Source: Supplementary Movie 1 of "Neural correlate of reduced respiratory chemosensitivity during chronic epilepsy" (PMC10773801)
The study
The authors image single neurons in two mouse brainstem nuclei, the RTN (breathing) and RVLM (cardiovascular), before, during and weeks after inducing status epilepticus (SE) with kainic acid injected into the hippocampus.

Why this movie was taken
It records RTN neurons and EEG together during SE induction (0.3 μg kainic acid) in a freely behaving adult male C57BL/6J mouse. Neurons express the calcium sensor GCaMP6s (synapsin promoter; brighter when calcium rises), seen through a GRIN lens and head-mounted microscope. Top right: motion-corrected image with coloured outlines around selected cell bodies. Top left: calcium traces in matching colours. Bottom left: EEG (white). An orange vertical line is the time cursor, moving from about 1350 to 1550 on an axis without printed units (probably seconds). Bottom right is empty. Acquired at about 10 frames/s; playback 8x. Recording began about 6 min after injection. No scale bar.

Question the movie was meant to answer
What does RTN neuron calcium activity look like alongside the EEG during SE induction?

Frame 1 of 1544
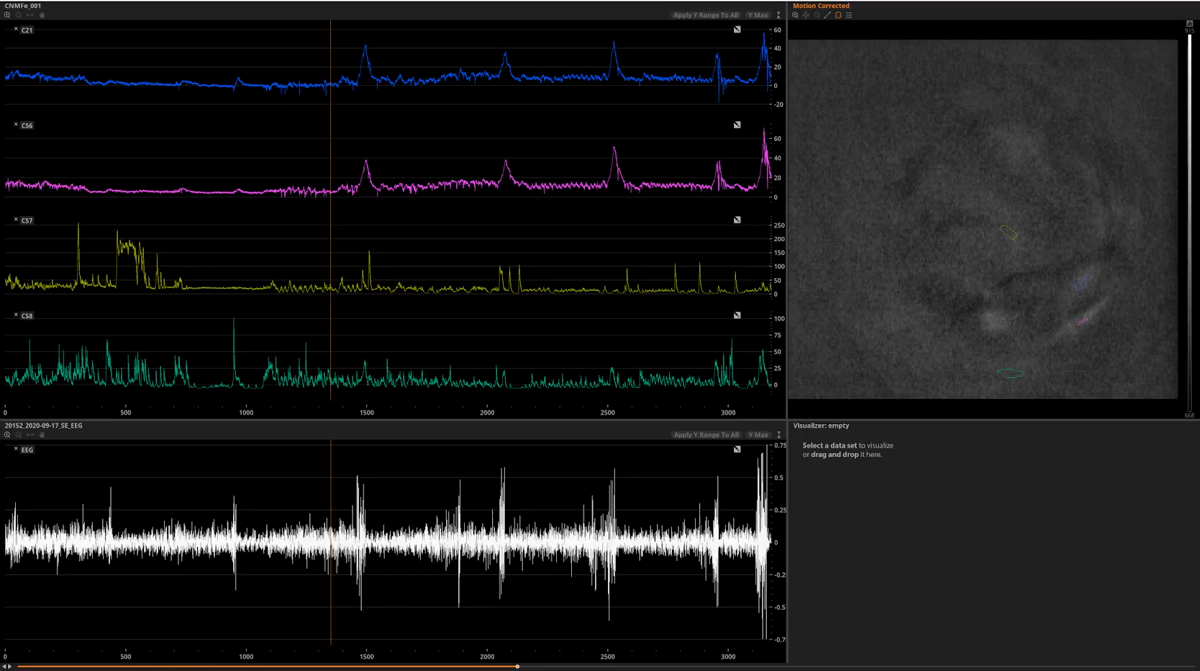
RTN neurons in the ventral medulla help convert CO2/H+ and other inputs into excitatory drive for breathing, and seizures starting in the forebrain can probably reach them through multisynaptic descending pathways. Hippocampal kainic acid excites glutamate receptors and recruits networks into repeated seizures. GCaMP6s reports the resulting calcium, largely entry during firing, but it rises and decays over hundreds of milliseconds to seconds, so it smooths spikes. The experiment asks whether single RTN neurons follow the seizures seen on EEG.

At the cursor, near 1350, the network is between discharges: EEG amplitude is low, after a brief burst near 950 and before a larger one near 1470. The four outlined cells are dim. C21 and C56, neighbours, sit near baseline, C57 shows only small events, and C58 has modest brief transients.

The full-session traces already show that the cells differ. C21 and C56 rise together around several large EEG bursts, but show no comparable peak with the burst near 1880. C57 has a sustained calcium elevation near 500 without a matching burst, and C58 spikes near the 950 burst. The C21–C56 match could reflect shared input, or shared neuropil fluorescence or residual motion, since they lie close together.

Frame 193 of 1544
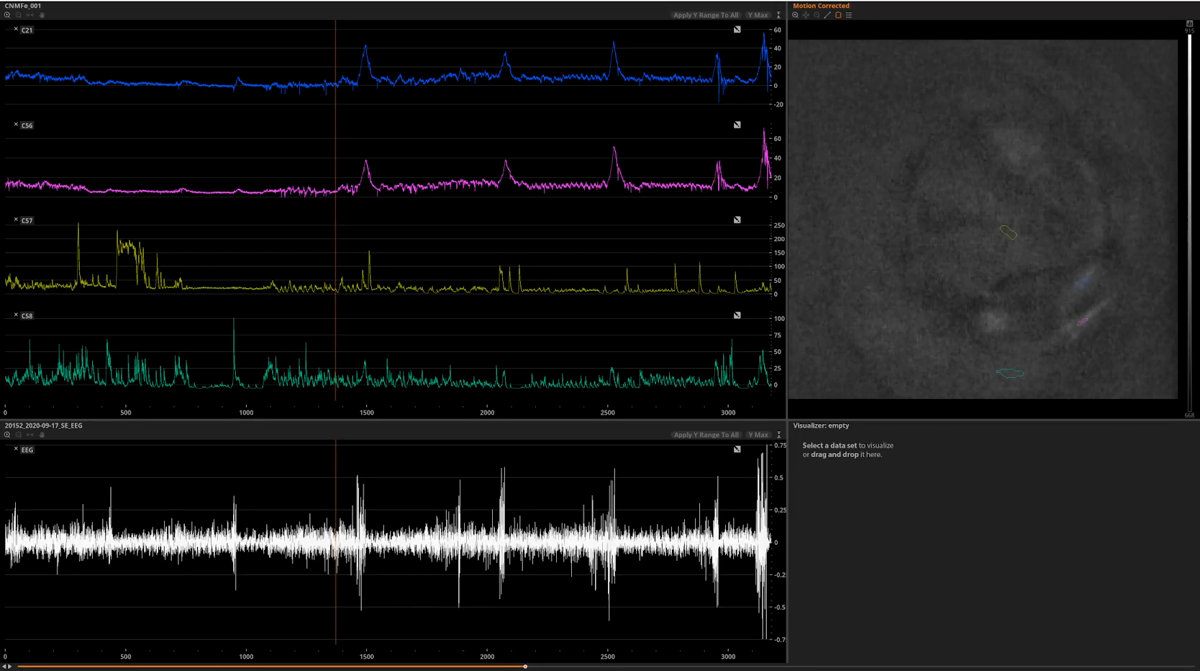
The RTN neurons stay in the quiet state between EEG bursts as the cursor advances from about 1350 to 1371. None of the four outlined cells brightens beyond frame-to-frame flicker, C21 and C56 remain near baseline, and C57 and C58 show only small fluctuations. The EEG also stays at low amplitude, so neither recording shows a strong discharge here. Low GCaMP6s signal does not mean silence: steady firing can hold calcium nearly constant, and isolated spikes may be lost in the noise.

This stretch gives a baseline for what follows. The traces just ahead of the cursor show C21 and C56 stepping up slightly near 1400, together with a small C57 peak and well before the large EEG burst near 1470. That could be an early change in input to these cells, from breathing, arousal or seizure activity the EEG electrode misses. Shared background could link the neighbours C21 and C56, but C57 lies farther away, so tissue movement or a common input would have to explain all three.

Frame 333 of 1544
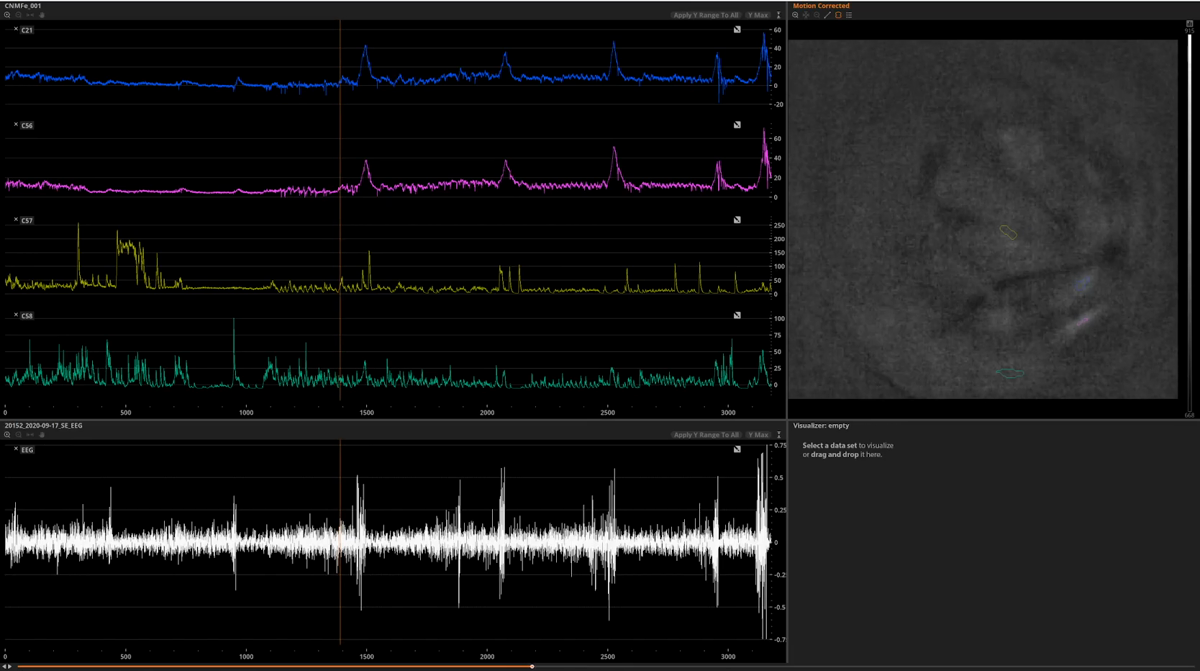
C57 probably begins to fire more at the end of this quiet stretch, while the tissue around it also changes. As the cursor moves from about 1371 to 1390, the tissue just beside C57's outline brightens over roughly the last five units, at the start of a small peak in its trace. EEG amplitude stays low and C58 does not clearly brighten.

Over the same interval dark branching lines, probably blood vessels whose haemoglobin absorbs light, sharpen across the field, one running beside C21. An unoutlined round bright spot near C56, possibly another cell, fades, while C56 and C21 look slightly brighter. Local vessels may be dilating with a change in activity or blood pressure, or the tissue may have shifted along the focal axis, which in-plane motion correction cannot undo. A focus shift would explain sharper vessels, one spot fading and another sharpening without any change in firing, so the slight step in C21 and C56 needs caution. C57's brightening is compact and matches its own transient, but it starts alongside these shifts, so focus could contribute to it too.

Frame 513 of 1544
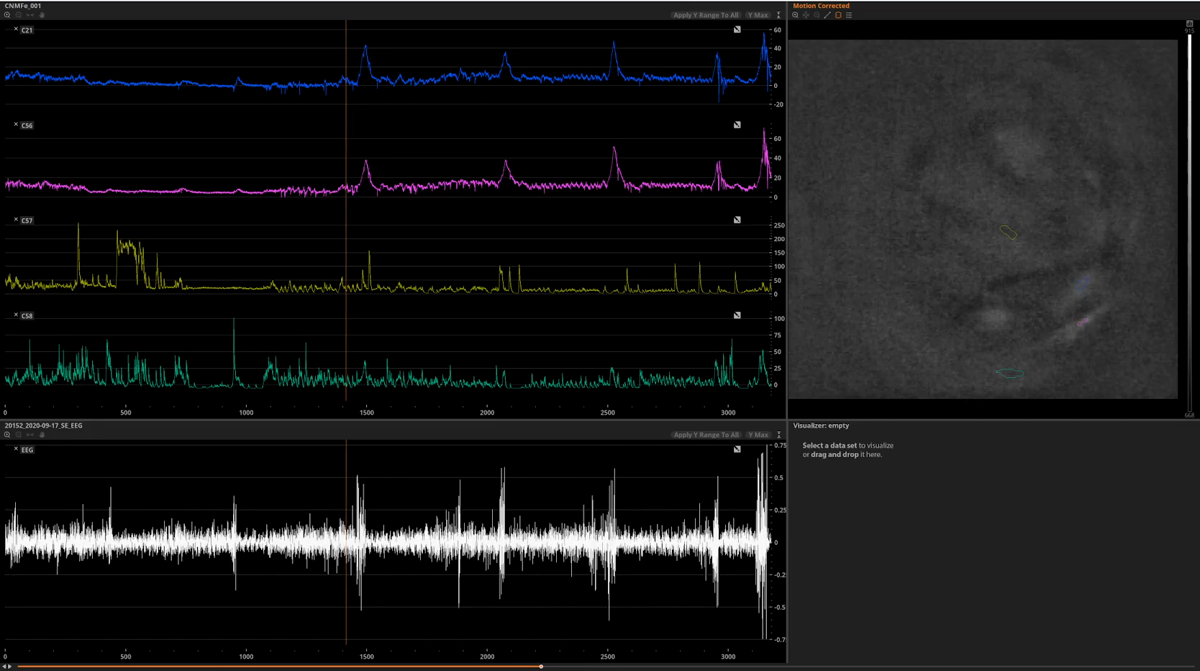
C57 completes a calcium transient while the EEG is still between bursts, so an RTN cell can become active without a large EEG discharge. As the cursor moves from about 1390 to 1414, a compact patch touching C57 peaks near 1395 and is gone by about 1402, matching a small peak in its trace. C21 brightens slightly with it, C56 holds its small step, and both then drift back down. The vessel beside C21 stays dark through C57's rise, so a brief burst of firing fits better than refocusing, perhaps with input shared among the three. C58 shows no clear brightening.

Afterwards the round unoutlined body near C56 regains its signal over roughly ten seconds (if the axis is in seconds) and begins to dim again. For most of that rise the vessel stays dark and C56 stays bright. A simple return to the earlier focal plane should have reversed all three together, so a slow calcium rise in that cell is possible, perhaps from sustained firing. By the end, however, the vessel pattern is paler and C56 looks more diffuse, so tissue movement or a change in vessel calibre probably still contributes.

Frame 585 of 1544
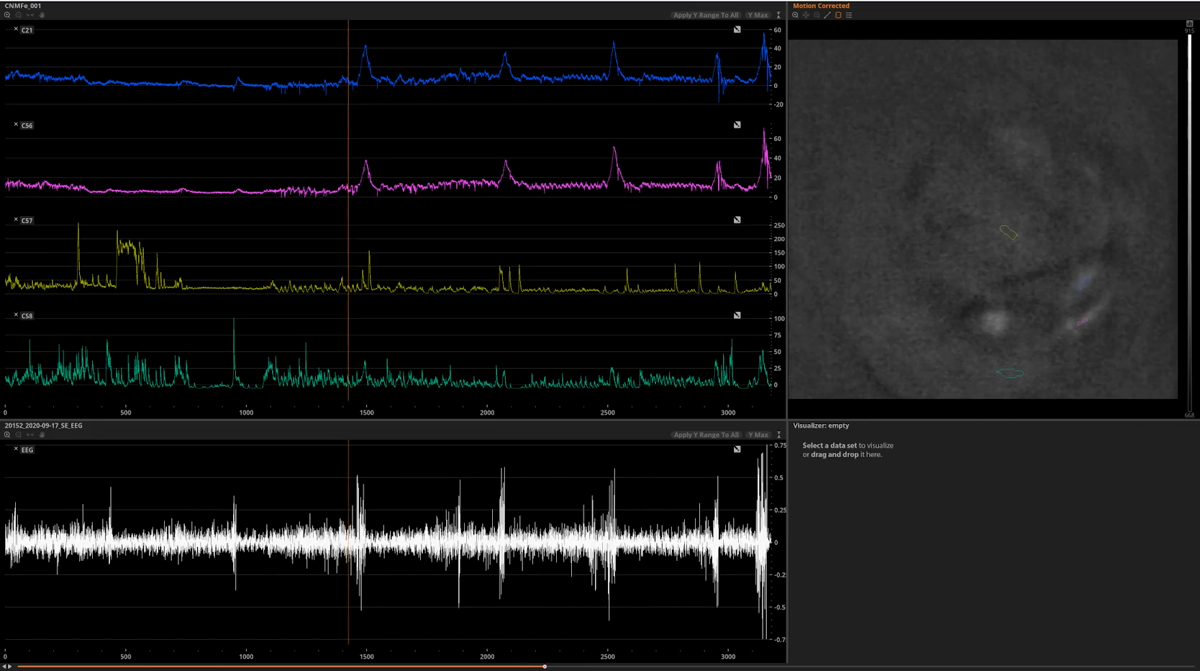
The unoutlined cell-like body near C56 goes through another slow cycle while the EEG stays between bursts. As the cursor moves from about 1414 to 1424, this body fades, then brightens to well above its starting level. C56 and the vessel beside C21 first sharpen as the body fades, and then stay distinct through the early part of its recovery. At the end, the body is brightest just as C56 becomes more diffuse and the vessel paler.

This recurring opposition makes tissue movement through the focal plane more likely than my last note suggested for this body, perhaps driven by posture or breathing effort. Focus may not explain everything: the body starts recovering before C56 and the vessel blur, so a calcium rise could be superimposed. C21 remains bright, while C57 and C58 show no clear response. C56's image change therefore shouldn't be read as a fall in firing, and no seizure-linked recruitment is evident yet.

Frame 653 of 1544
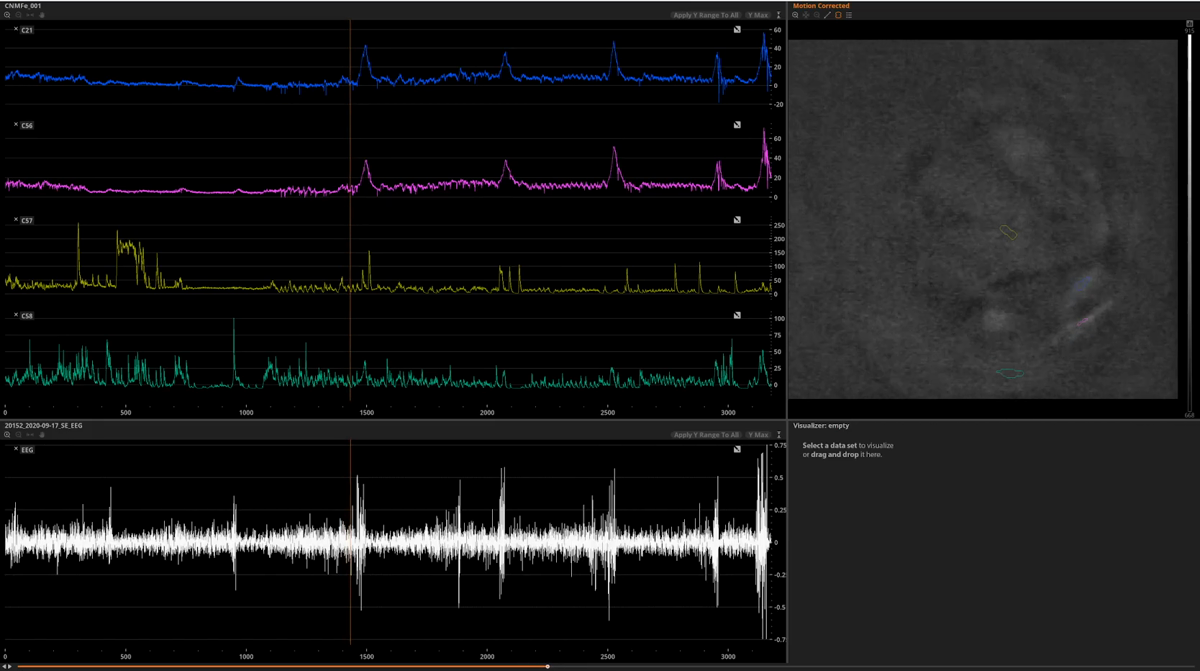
The RTN tissue probably keeps moving relative to the lens while seizure activity on the EEG stays low. As the cursor moves from about 1424 to 1432, the unoutlined body dims while C56 sharpens, brightens again as C56 blurs, then dims as C56 resolves into a thin, elongated profile. At the moment of the blur, near 1428, the cells also slip sideways together by a small fraction of the distance between C21 and C56. These reversals occur within seconds, and the vessels change clarity too, as expected if structures at different depths come into focus in turn. Head movement, posture or changing breathing effort could drive this.

The repetition makes the slow calcium rise I proposed earlier for the unoutlined body less likely, though its partial recovery while C56 is still sharp leaves room for some real activity. C56's long profile may include a process as well as a soma. C21 stays visible with no distinct transient, and C57 and C58 do not clearly brighten. Recruitment by the approaching EEG burst is therefore not evident, and these shifts set the background any real response must exceed.

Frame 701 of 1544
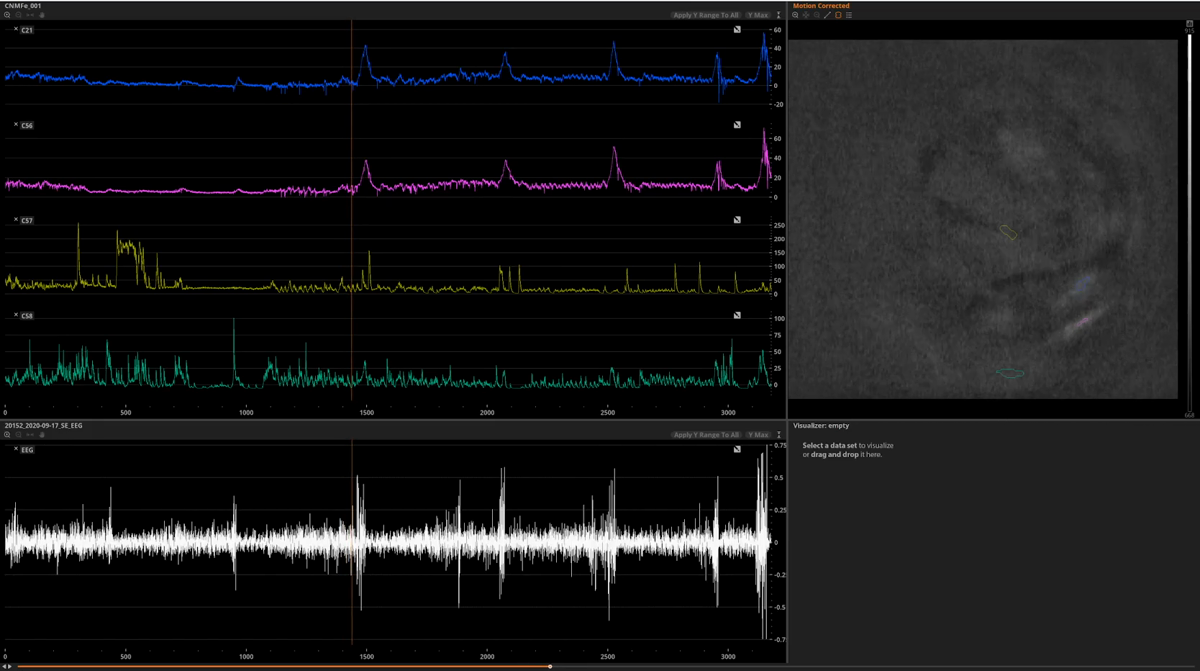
The RTN tissue probably settles into one focal position over these roughly six seconds (cursor about 1432 to 1438), while the EEG stays at low amplitude. The vessel beside C21 darkens progressively into a continuous band, other dark branches sharpen across the field, and the unoutlined body fades. C56 brightens and tightens into a compact streak, and this arrangement then holds. It resembles the state seen near 1390, as if the same depth has come back into focus.

Dilation could also darken a vessel within seconds, but it would not by itself sharpen C56 or fade the body. Rising CO2 is an unlikely cause of dilation here: in other work on mice, vessels of the RTN region constrict when CO2 rises, which supports the drive to breathe (PMC7521922).

C56's gain therefore isn't good evidence of firing, especially as its trace shows no distinct peak here. C21, C57 and C58 do not clearly brighten, so no recruitment is evident shortly before the large EEG burst.

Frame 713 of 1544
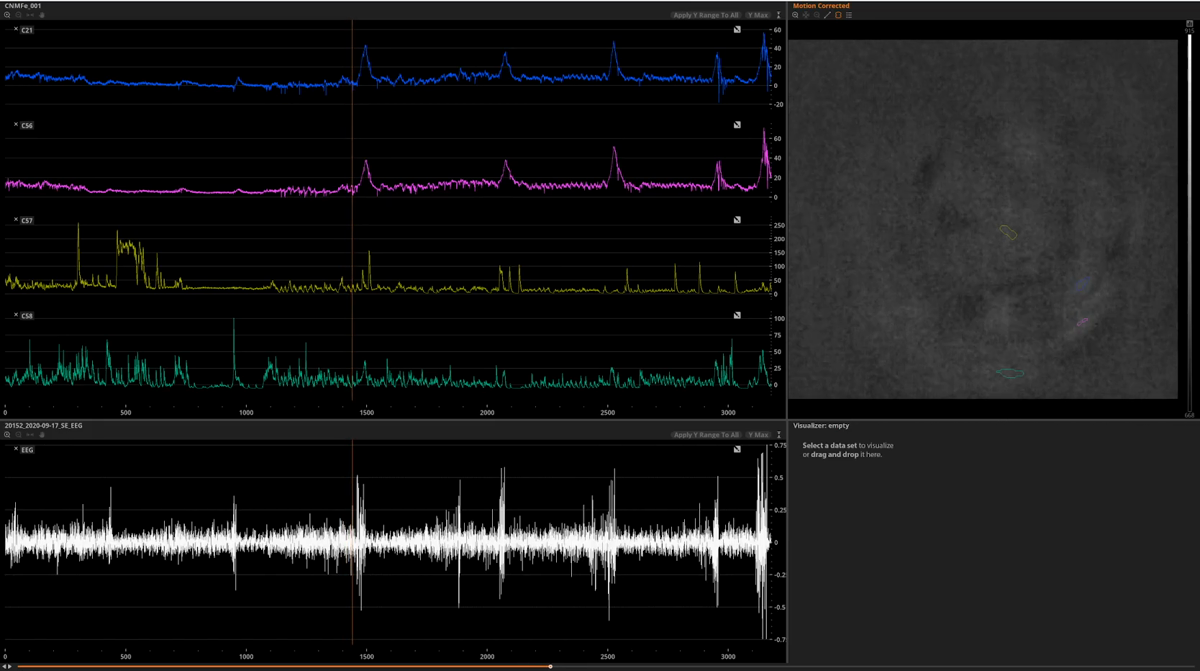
The RTN tissue is probably jolted out of the focal position it had held, rather than its neurons abruptly falling silent. Between one displayed image and the next, about 1.6 axis units apart, C56's bright streak collapses to a faint, diffuse patch, C21 dims, and the vessels beside C21 and across the field lose contrast together. Only one such image falls in this interval, so how fast the change came and how long it lasted cannot be read.

The speed therefore cannot rule out a pause in firing: GCaMP6s in mouse cortex loses half its signal in roughly 0.4 to 1.8 s after activity ends (PMC4177405). The field-wide loss of vessel contrast is the stronger argument, because neither silenced neurons nor a change in vessel calibre would blur everything at once. The unoutlined body stays visible and looks slightly broader, as expected if another depth is coming into focus. A sudden head or body movement could cause this, though the mouse is not shown.

EEG amplitude stays low at the cursor, and C57 and C58 show no clear response, so the seizure-coupling question remains open just before the large burst.

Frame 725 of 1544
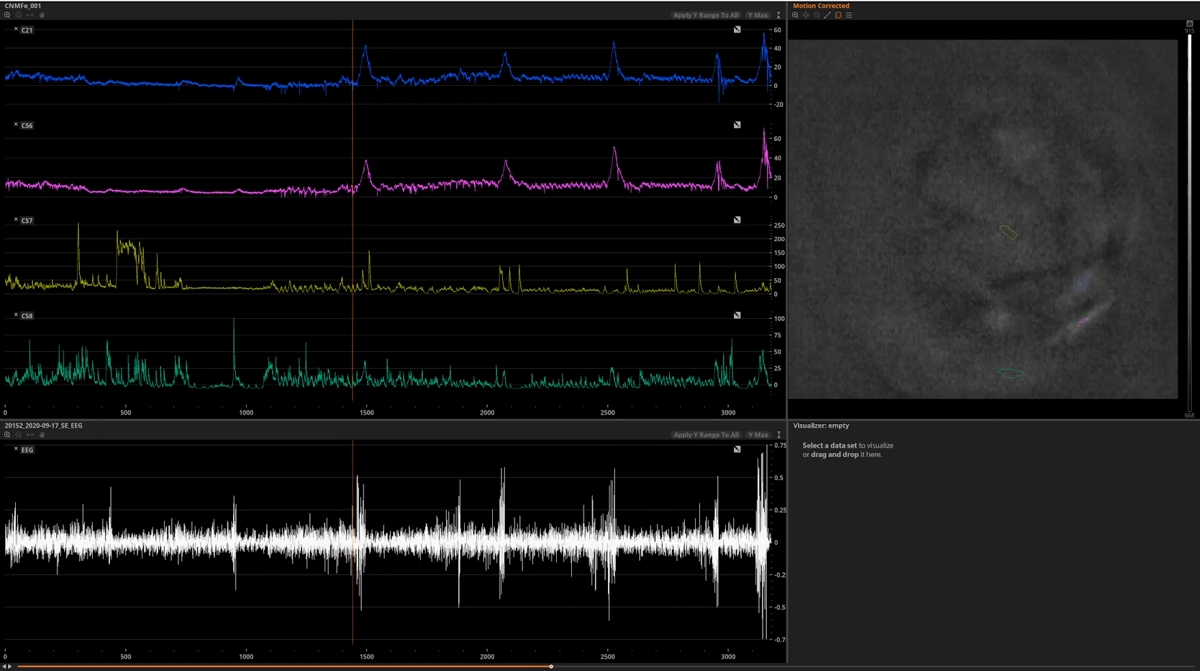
The RTN tissue probably springs back toward its earlier focal position, which supports reading the previous loss of signal as displacement rather than a pause in firing. In the next displayed image, about 1.6 axis units later, C56 regains its elongated profile, C21 brightens, and the vessel beside C21 darkens along with branches across the field. GCaMP6s can brighten this fast when neurons fire, but firing would not restore the vessels at the same moment. A brief postural movement or a deep breath could displace the brainstem for about this long or less, though neither is recorded here.

The unoutlined body tightens with C56 instead of fading, so the opposition I described earlier is not fixed. The tissue may have stopped at an intermediate depth where both are visible, or that cell's calcium may be higher now. C57 and C58 show no clear response and the EEG stays low, so seizure-linked recruitment is still not evident.

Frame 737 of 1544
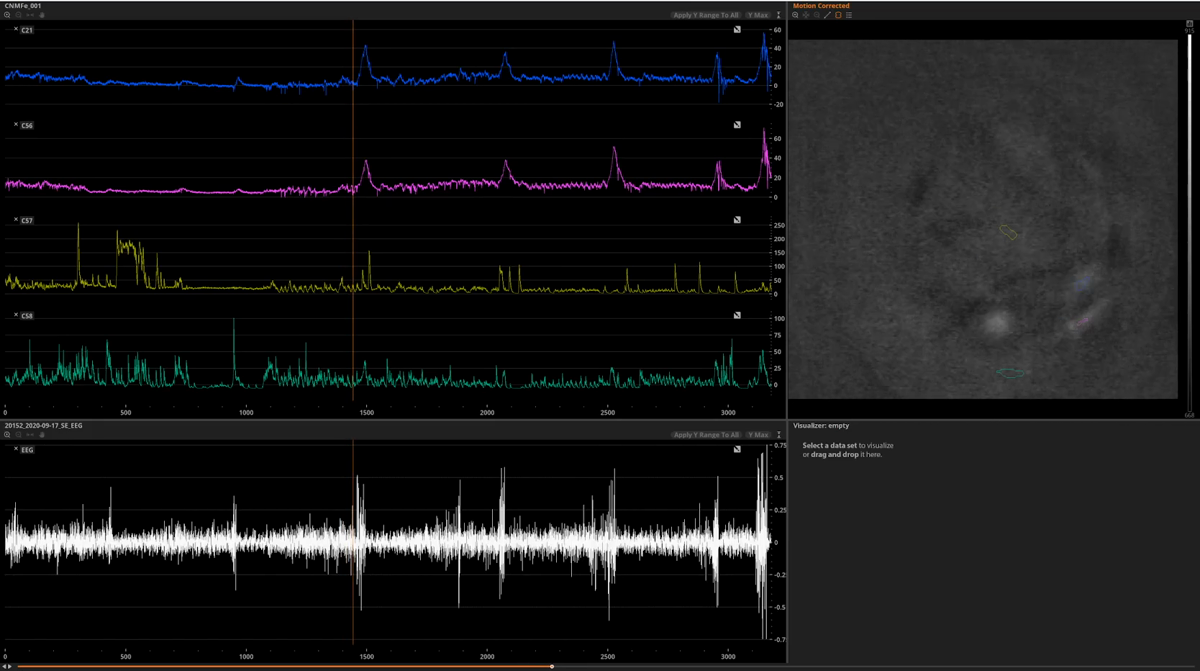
The RTN tissue is displaced bodily and then slides back, the most direct sign so far that the brainstem is moving relative to the lens. In one displayed image, near 1443, C21, C56, the unoutlined body and the vessels all sit shifted in the same direction by roughly two-thirds of the distance between C21 and C56, so both cells lie outside their outlines. In the next image, little more than a second later if the axis is in seconds, they are nearly realigned. Motion correction has therefore left some sideways movement as well as focus changes. While displaced, the outlines sample neighbouring tissue, so a dip in either trace could arise without less firing.

The return is not to the same depth. The body stays brighter, C56 is a shorter streak, and the vessel beside C21 is paler while another dark branch is clearer. The body's calcium may also have risen, but its brightening began with the displacement, so focus is the simpler explanation. Postural or respiratory movement could be the cause. EEG amplitude remains low, and C57 and C58 do not clearly brighten.

